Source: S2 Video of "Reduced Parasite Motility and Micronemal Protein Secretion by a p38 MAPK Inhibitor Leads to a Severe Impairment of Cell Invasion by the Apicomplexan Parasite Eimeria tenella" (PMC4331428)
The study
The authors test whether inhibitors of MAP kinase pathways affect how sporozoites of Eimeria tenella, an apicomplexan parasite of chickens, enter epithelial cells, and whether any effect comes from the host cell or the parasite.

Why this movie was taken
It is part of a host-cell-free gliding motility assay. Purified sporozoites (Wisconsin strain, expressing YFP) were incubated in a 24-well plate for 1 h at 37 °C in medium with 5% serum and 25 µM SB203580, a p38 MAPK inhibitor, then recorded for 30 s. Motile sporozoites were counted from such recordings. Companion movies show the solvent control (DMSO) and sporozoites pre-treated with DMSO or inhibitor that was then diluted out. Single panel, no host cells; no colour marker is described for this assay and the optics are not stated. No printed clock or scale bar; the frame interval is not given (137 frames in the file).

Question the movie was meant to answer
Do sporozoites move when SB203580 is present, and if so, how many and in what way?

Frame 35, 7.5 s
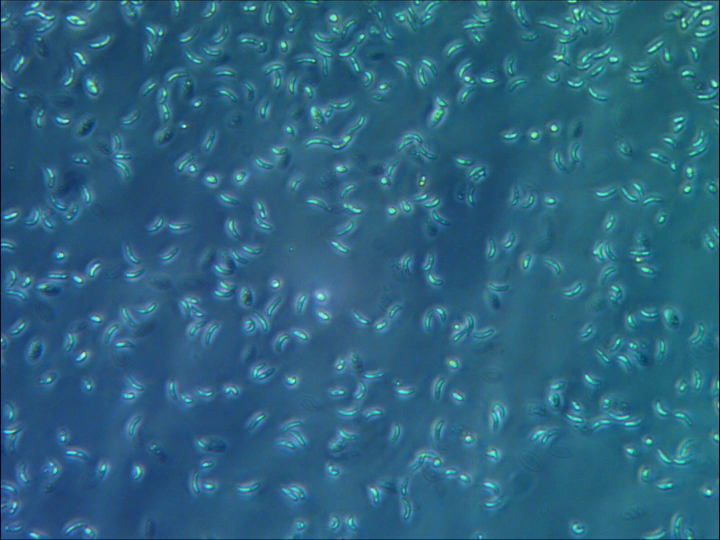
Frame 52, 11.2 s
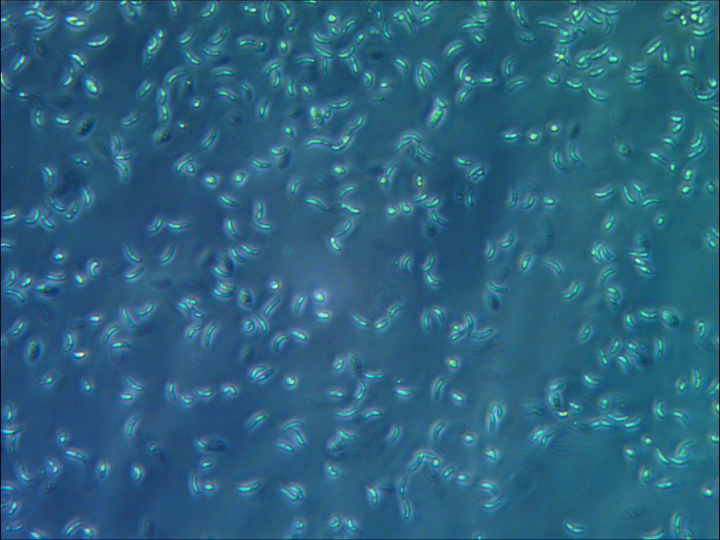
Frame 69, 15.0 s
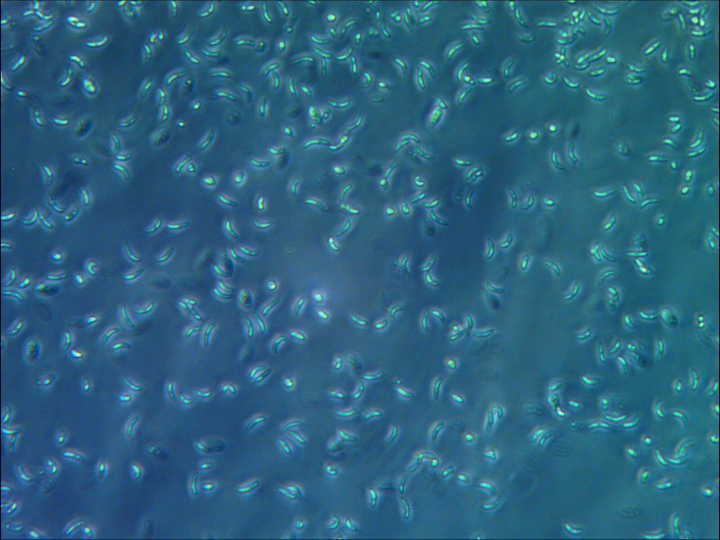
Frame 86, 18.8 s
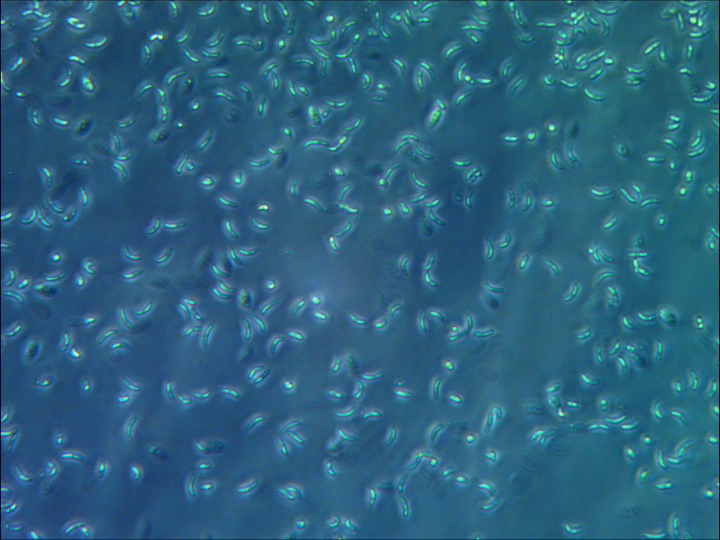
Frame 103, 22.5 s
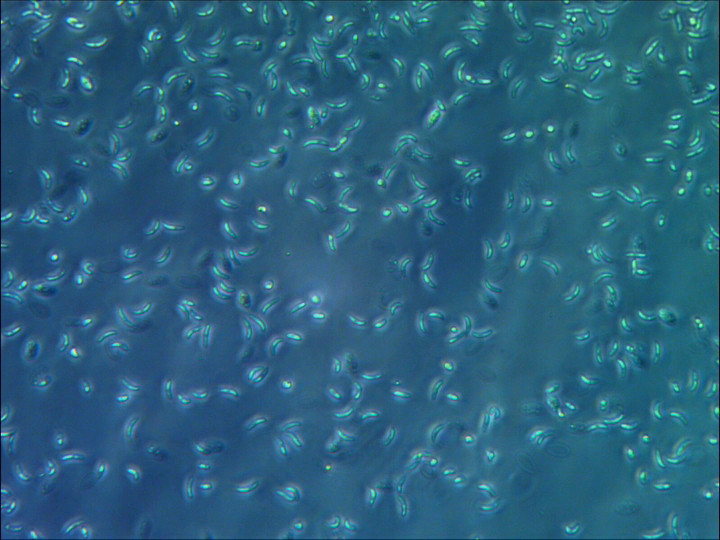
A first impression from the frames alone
One sporozoite curls over many seconds, then opens within about one frame. In the frames this cell is a curved crescent near 8.4 s, C-shaped by about 11 s, a tight hook from about 15 to 22.9 s, and open by 23.8 s. The notes inferred slow loading and fast release by comparing two different cells; here both phases occur in one cell. Slow closing with sudden opening fits a motor bending an elastic microtubule-supported cortex until an adhesion or a self-contact lets go. That mechanism is inference, and a roll about the long axis could mimic part of it.

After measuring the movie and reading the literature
Eimeria parasites curl slowly, then snap open
Some crescent-shaped Eimeria sporozoites curl into a hook over seconds and then spring open within about one movie frame (0.22 s): the full cycle was traced in the reported cell and in 4 of 9 others, and it also occurs without the drug.

What could not be tested comes first: there is no force, 3D, inhibitor or cutting experiment in these files, so the cause of the snap is untested, and event counts were made by eye without blinding.

The first reader's observation holds. The cell left of centre starts tilted almost end-on, lies down as a crescent, closes to a hook, holds, and is open one frame later. The turning angle is 58° around frames 40-46, about 125° around 67-74 and 126-135° until frame 108. In frame 109 the cell is open. Closing runs at about 11° per second; opening is at least 300° per second, limited by the frame interval. Drift and compression refresh do not explain it.

Rolling is a fair worry for this cell: it lies down early, and its traced length grows from 13.5 to 18.5 pixels on opening. Cells that stay in plane in the washed DMSO control settle the general point better. Of nine further cells traced in three movies, four show slow shortening followed by an abrupt return, and two of those do so twice. The other five do not show the full cycle: one opened over two or three frames, three gave no clean step, and one opened abruptly but also has a quick drop that may be a fast closing. Many other opening cells were already hooked when filming began.

The direction is nonetheless lopsided. Among 272 sharpest one-frame events I counted about 5 openings in the drug movie, 10-12 in DMSO, about 28 in washed DMSO and none clear in washed SB203580, with no clear closing. An automatic shape test agreed, 13 to 1, but missed most openings; a step detector dominated by jitter showed no asymmetry. The behaviour occurs without the drug; with one movie per condition, differences between conditions are not evidence.

Slow loading and fast release suit an elastic body held bent until something lets go. The proposed motor is less secure: PMC5242020 cites Russell and Sinden (1981) for Eimeria bending that resists cytochalasin B while pivoting depends on actin. Release of an end-to-end contact, or fast active extension, remains possible.

The source paper counted moving sporozoites; the passages and Fig 3 say nothing about curling. Bending in Eimeria is old knowledge and a microtubule spring has been proposed for Toxoplasma. What I did not find in print is the one-way time course and its repetition in one cell. The 1981 paper and Pavlou 2020 were not read, so this is a new case of a known kind.

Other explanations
1) Roll or tilt of a rigid curved cell (under 10% as the whole story; likely contributes early in the target). For: the target starts end-on, brightness falls as it lies down, and traced length jumps at opening. Against: chord shortens at near-constant traced length, and S3 cells curl and reopen in plane.
2) Release of a self-contact between the two ends rather than a substrate adhesion (about 25%; compatible with elastic recoil). For: many DMSO hooks are near-rings. Against: the target is still an open C at frame 108.
3) Fast active extension or a motor switching direction (about 20-25%). Not excluded; no force data.
4) Movie artefact such as splice, dropped frame or compression freeze (under 2%). Neighbours do not jump with the target and events fall at many different frames.
5) Drug effect (under 5%). Openings are at least as frequent among the events in DMSO.

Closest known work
PMC5242020 (opened, passages), citing Russell and Sinden 1981 (J Cell Sci; original not read): Eimeria sporozoites bend and pivot, and bending resists cytochalasin B. Same: bending in this genus. Differs: the citing passage gives no speeds, hold time or asymmetry; the original may.
PMC9839348 (opened, passages), citing Pavlou et al. 2020 (not read): in Toxoplasma gliding, traction plus spring-like microtubule forces are postulated to drive forward motion. Same: spring idea. Differs: gliding tachyzoites, whereas several cells here curl and reopen in place. It also reports sharp body bends in MyoA and MIC2 knockouts.
PMC11631758 (opened, passages): actin-flow model of gliding modes; nothing on curl and snap in the passages read.
PMC12884444 (not opened, listing only): traction forces of Plasmodium sporozoites.
Left as new: the measured slow-close, fast-open time course and its repetition in one Eimeria cell.

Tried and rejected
Circular-arc model fit (wrong width, poor overlay). Step detection on tracked ellipse lengths (nearly equal up and down steps, mostly jitter). Automated open/close classifier (13 against 1, low sensitivity). Chord traces of small cells in a check are noisy; the (546,44) trace flickers both ways after about frame 43, which I take as segmentation splitting but did not verify, so it is not used. Condition differences not tested: one movie each, different numbers of hooked cells. A blinded count was not done.

